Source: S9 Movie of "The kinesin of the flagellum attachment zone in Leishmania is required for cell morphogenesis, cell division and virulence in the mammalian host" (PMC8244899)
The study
The authors use CRISPR-Cas9 to tag or delete the two Leishmania mexicana copies of FAZ7, a kinesin-domain protein of the flagellum attachment zone family, and examine the parasites in culture, in sand flies and in mice.

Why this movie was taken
It is part of the motility assay. Live promastigotes (the flagellated insect stage) of the FAZ7B null mutant, both alleles deleted, were taken from culture, placed on a glass slide under a coverslip and filmed in bright field with a 10x objective. There is no fluorescent marker. Cells were tracked with the Fiji plugin TrackMate. Small dark marks are cells; magenta circles appear to be the tracker's detections and coloured lines the tracks, which seem to be drawn in full throughout. The meaning of the line colours is not stated. Single panel; the methods give five frames per second for 30 s, but no clock or scale bar is visible. The parental line is in a separate movie.

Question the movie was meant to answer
How do promastigotes without FAZ7B swim, in speed and in directionality of their paths?

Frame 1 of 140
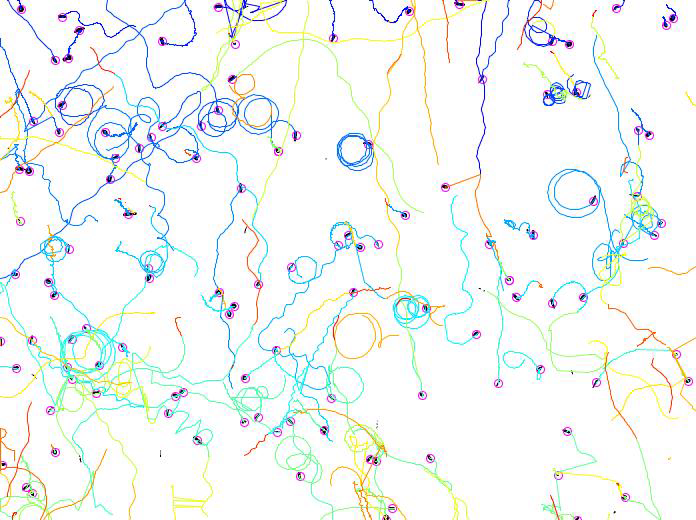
Each cell here is a *Leishmania mexicana* promastigote, which swims with a single flagellum emerging from the flagellar pocket at its anterior end. From other work, symmetric waves running from flagellar tip to base pull the cell forward, while asymmetric base-to-tip beats rotate and reorient it, so a path reflects both propulsion and steering. The flagellum attachment zone tethers the flagellum to the cell body at the pocket neck. These parasites lack FAZ7B, a kinesin-domain protein of the attachment zone family, and the test is how fast and how directionally they swim without it.

Because whole tracks appear already drawn, this frame previews behaviour over the recording. The null population is not uniformly paralysed: some cells cover long, gently winding courses, others circle repeatedly over nearly the same ring, and others stay within short, jagged paths. Ring swimming means a cell can propel itself yet gain little net distance, probably through a persistent bend in its beat or body, or interaction with the glass. Confined paths could be weak swimming, tumbling or drift. Some abrupt straight segments may be tracker mislinks between neighbours. The flagella are not resolved, so beating must be inferred, and any deficit needs the parental movie.

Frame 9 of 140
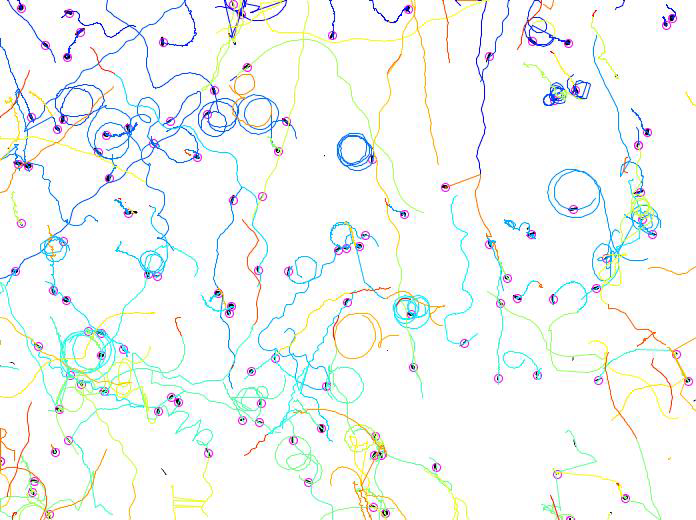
The null cells are propelling themselves in different ways side by side, over about 1.6 s at the stated frame rate. Several cells advance along winding paths, and neighbours head in opposing directions, so a shared fluid current cannot explain most of the movement. These cells still generate thrust, so losing FAZ7B has not abolished it.

The cell on the large isolated ring covers roughly a fifth of a lap, showing that circling is continuous swimming with a steady turning bias. At that rate a lap would take about 8 to 9 s and return the cell to its start. A persistently asymmetric beat or bent cell could cause this. Attraction to the glass is a weaker candidate: a hydrodynamic model of *L. mexicana*, which pulls itself flagellum first, found collision with or deflection from a wall but no stable swimming along it (PMC6333917).

Other cells, including a tight cluster, barely shift. They may be stuck, quiescent or beating without effective thrust; five frames per second is too slow to follow flagellar waves. Wild-type *L. mexicana* promastigotes also follow curved paths (PMC5308837), so how much of this mix comes from FAZ7B loss needs the parental comparison.

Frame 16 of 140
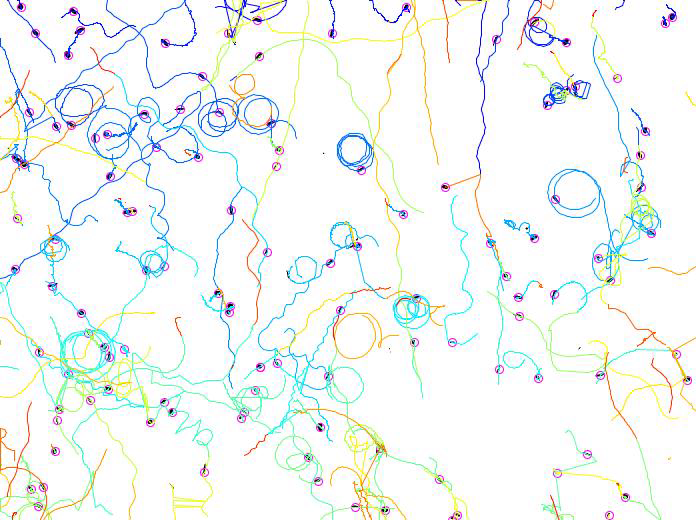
The circling null cells keep propelling themselves, so their poor net progress reflects steering more than lack of thrust. Over about 1.4 s the cell on the large isolated ring completes roughly another sixth of a lap, close to its earlier pace, and covers about as much path as several winding swimmers. A second cell on a tight isolated ring advances about an eighth of a lap. Both turn the same way as viewed, which fits a fixed asymmetry in beat or cell shape, or a chiral interaction with the glass; two cells cannot settle it.

Several other swimmers progress along their courses, one noticeably faster. One cell leaves a crowded group while its neighbours converge, so crowding there is partly transient. Other cells hardly move, probably stuck or without effective thrust. One stationary cell is joined to a distant course by an abrupt straight line, supporting the mislinking suspicion and cautioning against reading that segment as a fast run.

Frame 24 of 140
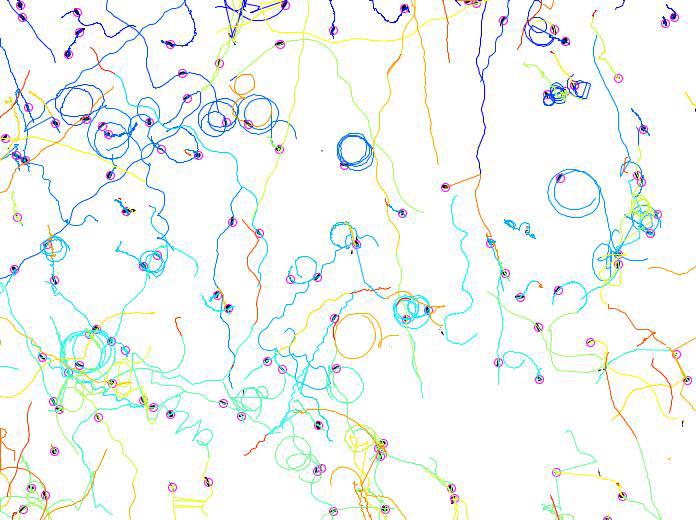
Turning bias in the null cells persists, but its direction is not shared. Over about 1.6 s the two isolated circlers keep their pace and sense, covering roughly a sixth and a seventh of a lap. A cell on the big crowded ring sweeps about a quarter lap the same way, while one on a small ring near the pair of overlapping loops turns the opposite way. That weakens the earlier hint of a common handedness. Each cell may carry its own beat or shape asymmetry, or cells with one chirality may be circling against opposite glass faces, which would look reversed from above.

Propulsion is equally uneven: two neighbours pass on near-parallel courses in opposite directions, so they are swimming rather than drifting, while a tight pair beside them stays put. Several cells remain visible after losing their detection, probably as they change focus or orientation, so broken tracks need not mean stopped swimming.

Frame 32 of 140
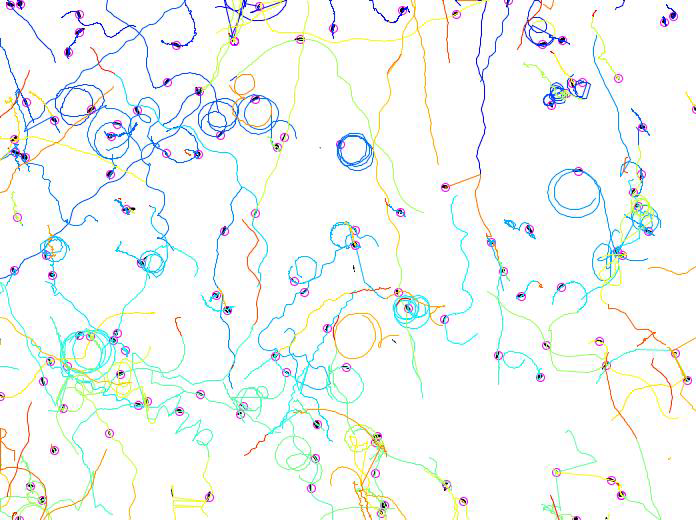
The null cells hold their individual swimming modes over these 1.6 s, suggesting that turning bias lasts longer than a single brief reorientation. The cell on the large isolated ring advances about another sixth of a lap; the one on the smaller ring covers about a fifth, somewhat more than before, in the same sense. Each travels roughly as much path as the faster winding swimmers, so curvature, not low speed, is what costs these circlers net progress.

The two neighbours that passed on near-parallel courses keep separating in opposite directions, while the tight pair near them still hardly moves. In the lower part of the field, two cells lying close together move apart, one each way, so that contact was temporary and probably just a crossing of paths. One undetected cell is picked up again within a crowded tangle of loops, supporting the view that detection gaps reflect focus or orientation. Whether FAZ7B loss makes circling or stalling commoner still cannot be judged without the parental cells.

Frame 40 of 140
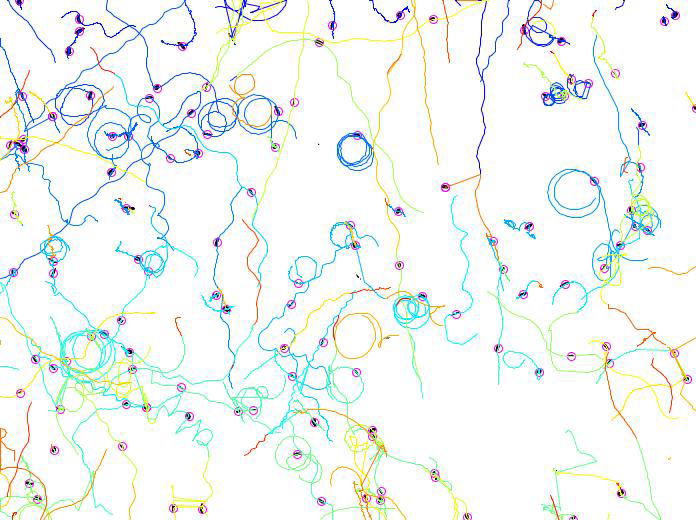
Circling in the null cells now looks more biased in handedness than the mixed picture at frame 24 suggested, though it is still not uniform. The two isolated circlers keep going, by roughly a seventh and a fifth of a lap. A cell on the big crowded ring and one on a ring in the upper-left tangle each sweep about a fifth to a quarter lap, all four in the same sense. A swimmer that separates from a nearly stationary cell, probably one it overlapped, curves the opposite way. Chiral flagellar swimming beside one glass face could favour one sense, with the exceptions near the other face, but this is a guess from few cells.

These cells travel about as far as faster winding swimmers, so thrust is retained. The zigzag swimmer in the lower left makes slow headway. Near it, separate cells now occupy both ends of the straight parallel lines, strengthening the mislink interpretation.

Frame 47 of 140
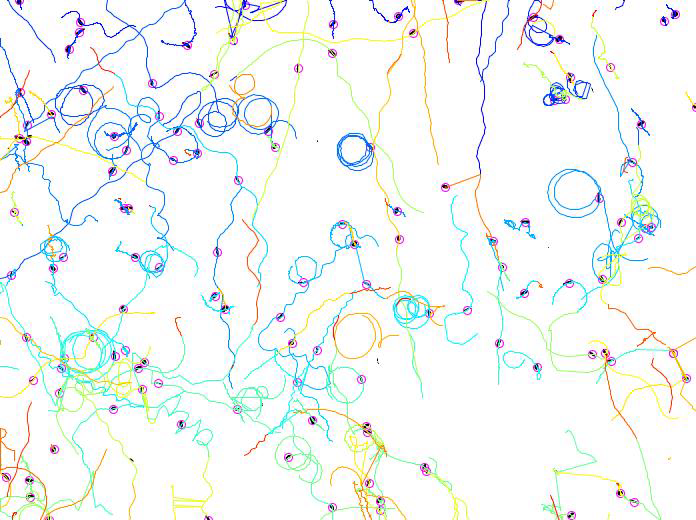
The null cells sustain propulsion, but speed and turning vary independently between them. Over about 1.4 s the cell on the smaller isolated ring covers about a quarter lap while the large-ring cell covers about an eighth, similar distances because the rings differ in size. The fastest swimmer, running along a nearly straight course in the upper middle, travels farther than either. The zigzag swimmer advances about half as far as a smoother-swimming neighbour.

Most circlers that can be followed turn the same way, but about a third turn oppositely, including cells on two small rings at the left, so any shared handedness is weak. In other work, high-speed video of *L. mexicana* promastigotes showed no rolling about the long axis (PMC5308837), while three-dimensional tracking found meandering helical paths with no overall handedness (PMC8238501). A cell that rolls little cannot average out a slight bend in its body or beat, so it would trace a circle; whether these cells roll is not resolved here.

An undetected swimmer is picked up at the far end of a straight line from a stationary cell, again suggesting a mislink.

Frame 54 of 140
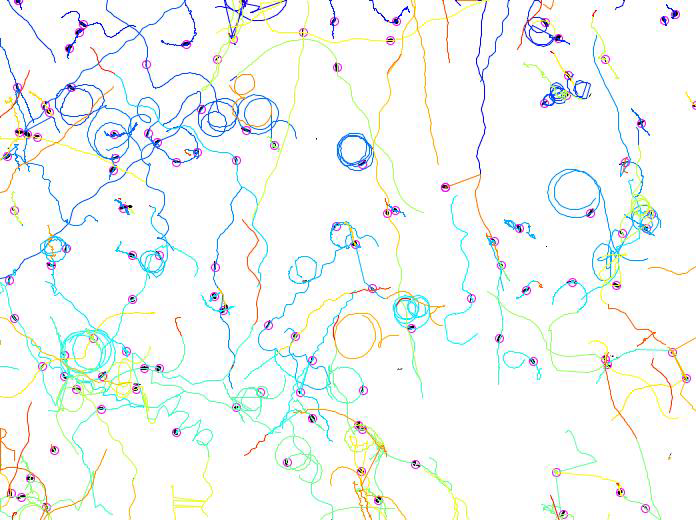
The large-ring null cell is turning more gently while it swims at nearly the same speed, so path curvature can change with little change in thrust. Over about 1.4 s it covers about a ninth of a lap, down from about a sixth early on, but its circle has widened by nearly a fifth and its path speed is within a tenth of its early value. A bend in the beat or body that is slowly relaxing would do this, as might a changing distance from the glass; the waveforms are unseen. The smaller-ring cell covers about a fifth of a lap.

Cells on the overlapping loops near mid-field and on several upper-left rings turn the same way as these two, while the two small-ring cells at the left keep their opposite sense. Handedness therefore looks stable within each cell even though it is not shared, as cell-specific asymmetries or swimming against opposite glass faces might produce.

The fast upper-middle swimmer again outpaces the circlers. Another swimmer reaches a nearly stationary cell, so some pairs form by chance encounter.

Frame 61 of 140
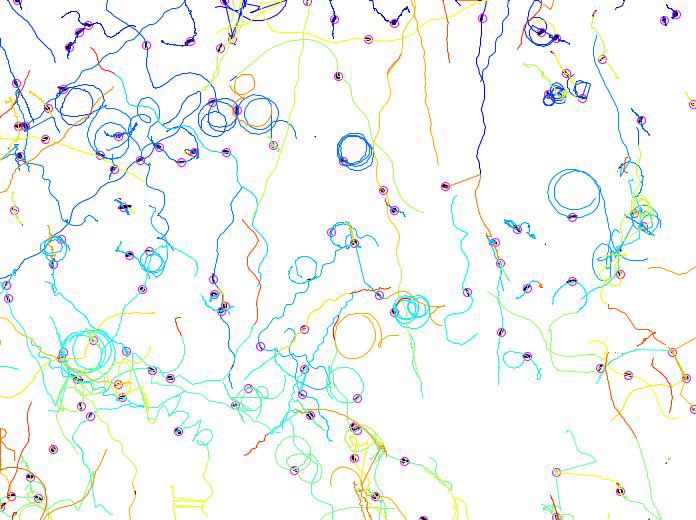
The swimming null cells pass close to other cells without becoming trapped, so their flagella still drive them onward after these encounters. Just above mid-field, a swimmer beside a nearly stationary cell continues along its course and leaves that cell behind. At the right, a pair that overlapped at frame 54 separates. Other cells meet: at the left edge two approach from opposite directions, and another swimmer reaches a slow-moving cell on the big crowded ring. In this crowded, thin layer, such contacts probably reflect crossing paths rather than adhesion.

Turning bias persists. The large-ring cell covers about an eighth of a lap and the smaller-ring cell about a fifth, while the two small-ring cells at the left keep the opposite sense and move more slowly. The zigzag swimmer makes almost no net headway because it is turning: it reaches the end of one sideways sweep, nearly stops and starts back on the next, as it also did near frames 20 and 39, though without stopping at the latter. This could be a real pause to reorient, or a helical path seen from the side, on which the cell would be swimming toward or away from the viewer at each turn.

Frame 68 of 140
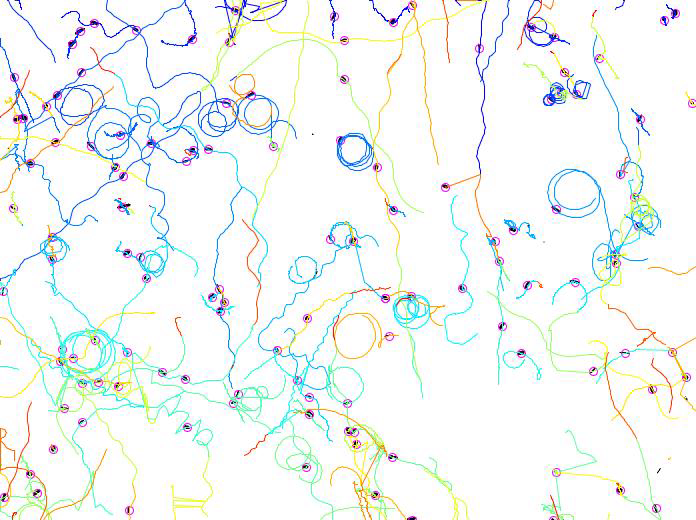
The zigzag null swimmer sweeps back across its course after the turn near frame 55, so its low displacement at frame 61 was not a loss of propulsion. Over these 1.4 s it reaches 7 to 8 px/s, about two-thirds of the smaller-ring cell's pace, on a fairly straight sweep. Its repeated sweeps fit a regular turning motion, perhaps a helix viewed from the side or alternate runs and reorientations; neither flagellum nor depth is resolved.

At the big crowded ring, the cells that met at frame 61 separate, supporting crossing over adhesion. Elsewhere, a swimmer creeps up to a nearly stationary trio left of centre, making a group of four; whether it attaches remains open.

The large-ring cell covers about an eighth of a lap and the smaller-ring cell about a fifth, the latter matching the path length of brisk, straighter swimmers. A cell on the mid-field loops sweeps about a quarter lap in the same sense, while the two left-hand circlers keep turning oppositely, so each cell's steering bias outlasts these changes in progress.

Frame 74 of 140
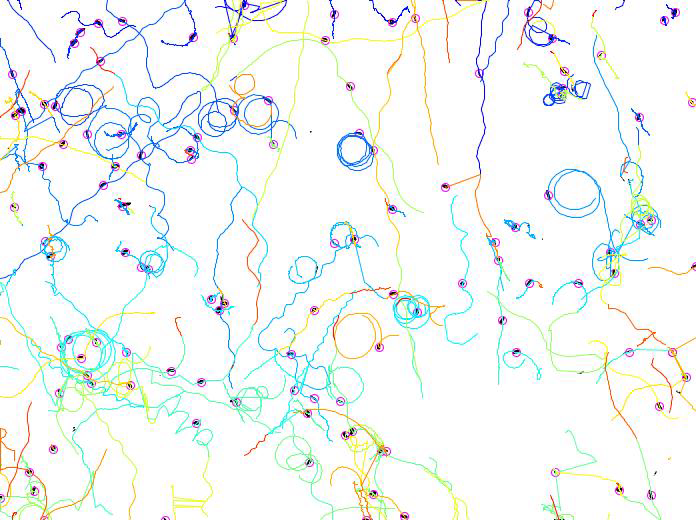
The null cells keep their own steering biases. Below mid-field, a swimmer follows a short tail to the edge of a large, unoccupied ring, slowing almost to a stop as it arrives; it has not yet travelled round the ring, so its sense of turning is open. It may be reorienting, or meeting a glass face, but its depth and flagellum are unresolved.

Over about 1.2 s the isolated circlers hold their pace, covering roughly a ninth and a fifth of a lap, while the two left-hand circlers keep the opposite sense. A fast, nearly straight swimmer in the upper field still travels at least as far as either, and the zigzag swimmer continues along its current sweep at roughly two-thirds of its smoother neighbour's advance.

In the group of four left of centre, the slow arrival now overlaps a stationary cell. It has not swum through as earlier crossers did, so contact or brief adhesion is possible, though its own weak propulsion would explain the delay too.

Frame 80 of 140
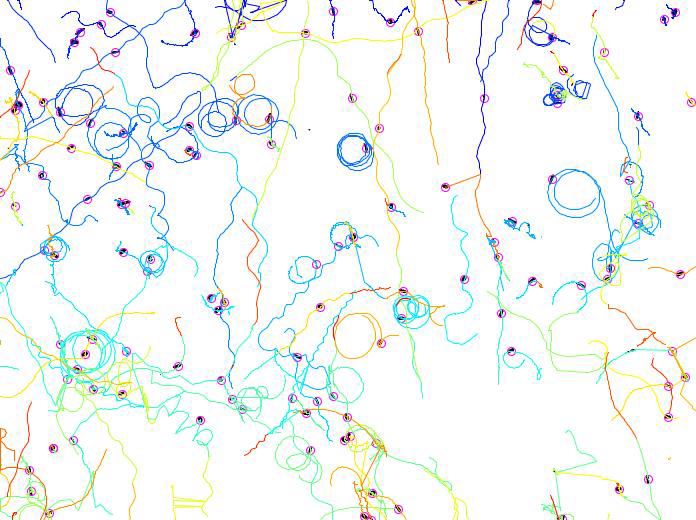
The null circlers keep swimming while entering and leaving contacts, so most encounters in this layer still look like brief crossings. On the right-hand of the two left-side small rings, two touching cells part over these 1.2 s: one continues along the ring in its opposite-handed sense while the other slides away across the interior. On the big crowded ring, a brisk circler sweeps about a sixth of a lap in the commoner sense and runs up to a slower cell; whether it passes is not yet clear.

The isolated circlers advance about a tenth and a sixth of a lap, with steering unchanged. The zigzag swimmer slows as it reaches the end of its sweep, where it has turned back before. The group of four shows no separation, leaving weak adhesion possible.

Below mid-field, the swimmer at the edge of the empty ring makes a sharp hook: it barely moves at the tip, then starts back up alongside its own tail. Such a near-stop and reversal of heading is what a bout of the asymmetric, rotating beat would produce, though the beat cannot be seen.

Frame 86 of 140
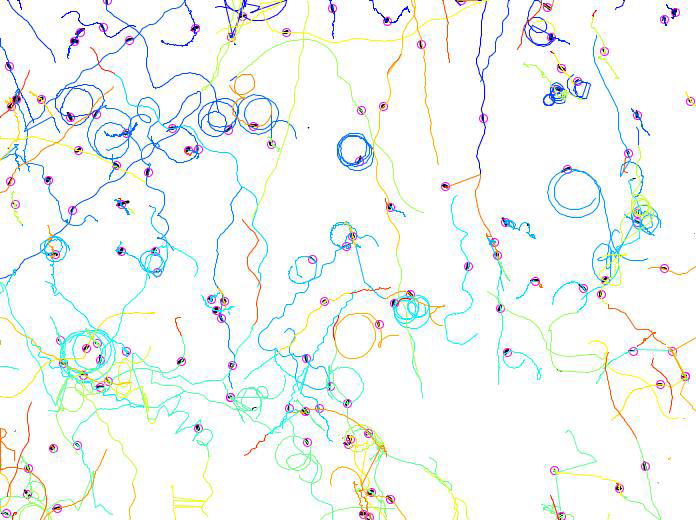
A null cell has now settled into circling, and it turns in the less common direction. The swimmer below mid-field that hooked round at frame 80 moves briskly onto the large empty ring, covering about a ninth of a lap over these 1.2 s. Circling can therefore begin during the recording, here straight after a reorientation. The cell may have come close to a glass face, or its beat may have changed; neither is resolved.

On the big crowded ring, two overlapping cells part: one sweeps on in the commoner sense and leaves a slower cell behind, again favouring crossing over adhesion. In the group of four, the overlapped cell edges out but stays beside the others, so weak attachment is less likely but still possible.

The established circlers keep their steering, covering about a ninth and nearly a quarter of a lap. The zigzag swimmer turns at the end of its sweep and heads back at a pace close to its usual mid-sweep speed, so its brief halt belongs to the turn rather than to a failing beat.

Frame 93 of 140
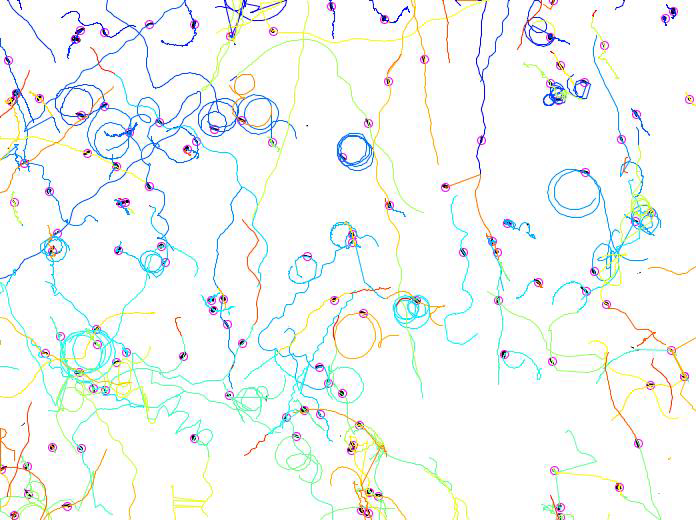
The slow null cell that had overlapped the group of four now swims free, so it was a slow crosser rather than a stuck cell. Over these 1.4 s it edges away while the other three barely shift; its average pace across the group was only about a third below its approach. At the big crowded ring another swimmer crosses the interior, overlaps a nearly stationary cell and emerges on the far side, again favouring passing over sticking.

Below mid-field, the recently settled circler covers about an eighth of a lap in the less common sense, so the new turning bias has persisted beyond a single reorientation. On the right-hand of the two left-side small rings, one cell circles about a quarter lap, also in that sense, while its former partner moves outward.

The two isolated circlers keep the opposite sense, covering about an eighth and a quarter of a lap. The zigzag swimmer runs along a new sweep, covering about half the smaller-ring cell's path. Speed and steering thus differ between cells, probably reflecting differences in beat pattern or body shape that cannot be resolved here.

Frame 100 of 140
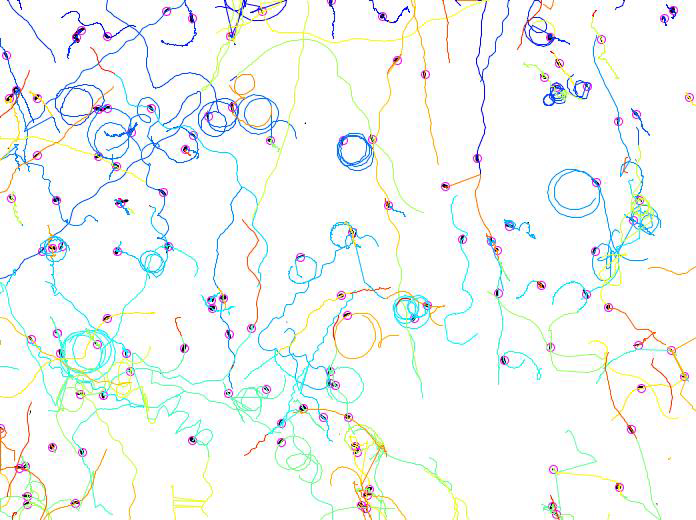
The null cells' propulsion and steering still vary independently. The cell that recently took up circling below mid-field covers about another ninth of a lap in the less common sense, roughly a third of a lap since it settled, so its new turning bias outlasts a momentary reorientation. The two isolated circlers keep the opposite sense, covering about a tenth and a fifth of a lap, and the smaller-ring cell again matches brisk straighter swimmers in path length. The zigzag swimmer makes little net progress over these 1.4 s because it reaches another turning point, so its near-stops keep falling at the ends of its sweeps. A full left-and-right cycle takes about 8 s, similar to one lap of the large ring, which favours a helical path seen side-on, though stop-and-turn swimming is not excluded.

The slow cell released from the group of four moves steadily away while the other three stay put, so it was not lastingly attached. On the right-hand of the two left-side small rings, two cells converge and end overlapping, and three more bunch below mid-field. Whether these are crossings is open. At the big crowded ring, a swimmer leaves along an outward course, so entering a crowded area need not trap a cell.

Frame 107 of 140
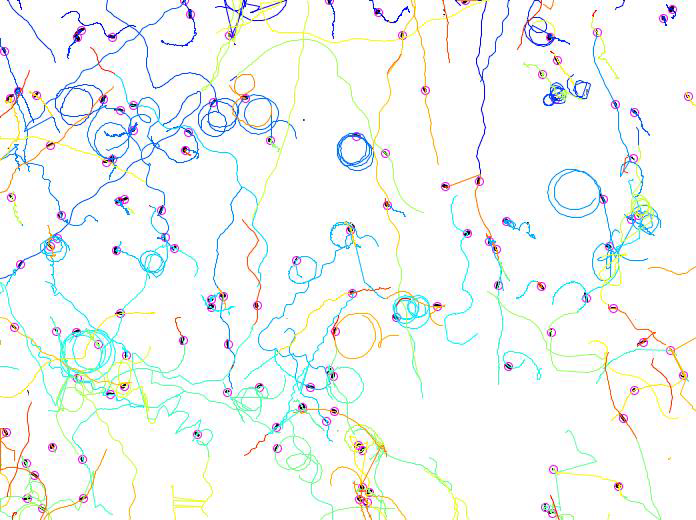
A null cell with one of the steadiest turning biases now appears to be giving it up. The large-ring circler, which has turned the same way since the start of observation, slides off its ring onto the nearly straight course leading away, while still advancing at about its earlier pace. The change was prepared gradually: its circle had already widened by about a third at almost constant speed. Circling is therefore probably not always fixed by a permanently bent body or flagellum; its beat may have become more symmetric, or it may have drifted away from the glass surface.

Others keep turning. The smaller-ring cell covers about a seventh of a lap and a cell on the big crowded ring about a sixth, both in the commoner sense, while the recently settled circler below mid-field covers about a seventh in the opposite sense. At the right-hand of the two left-side small rings, the overlapping cells part and one takes an outward course, again favouring crossing over adhesion. The zigzag swimmer starts its next sweep, still well below the pace of a fast, nearly straight swimmer in the upper middle.

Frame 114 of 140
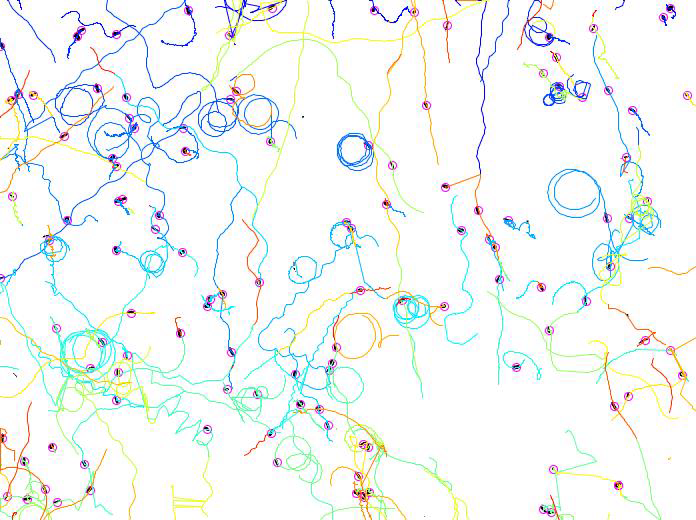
The null cell that gave up circling is now swimming nearly straight, so its switch at frame 107 was real. Over these 1.4 s it travels well clear of the large ring toward the right-hand tangle, covering about the distance it used to cover along an eighth of a lap. Its steering thus changed with little change in thrust, probably because its beat became more symmetric or it left the glass.

Other turning biases hold: the smaller-ring cell covers about a sixth of a lap in the commoner sense, and the circler below mid-field about an eighth in the opposite sense. The zigzag swimmer crosses mid-sweep at roughly two-thirds of the smaller-ring cell's path, its usual pace between turns.

On the big crowded ring, a circler runs up to a nearly stationary cell and overlaps it; passage is not yet shown. A small-ring cell near mid-field loses its detection yet still creeps onward, so a gap in detection does not mean that swimming has stopped.

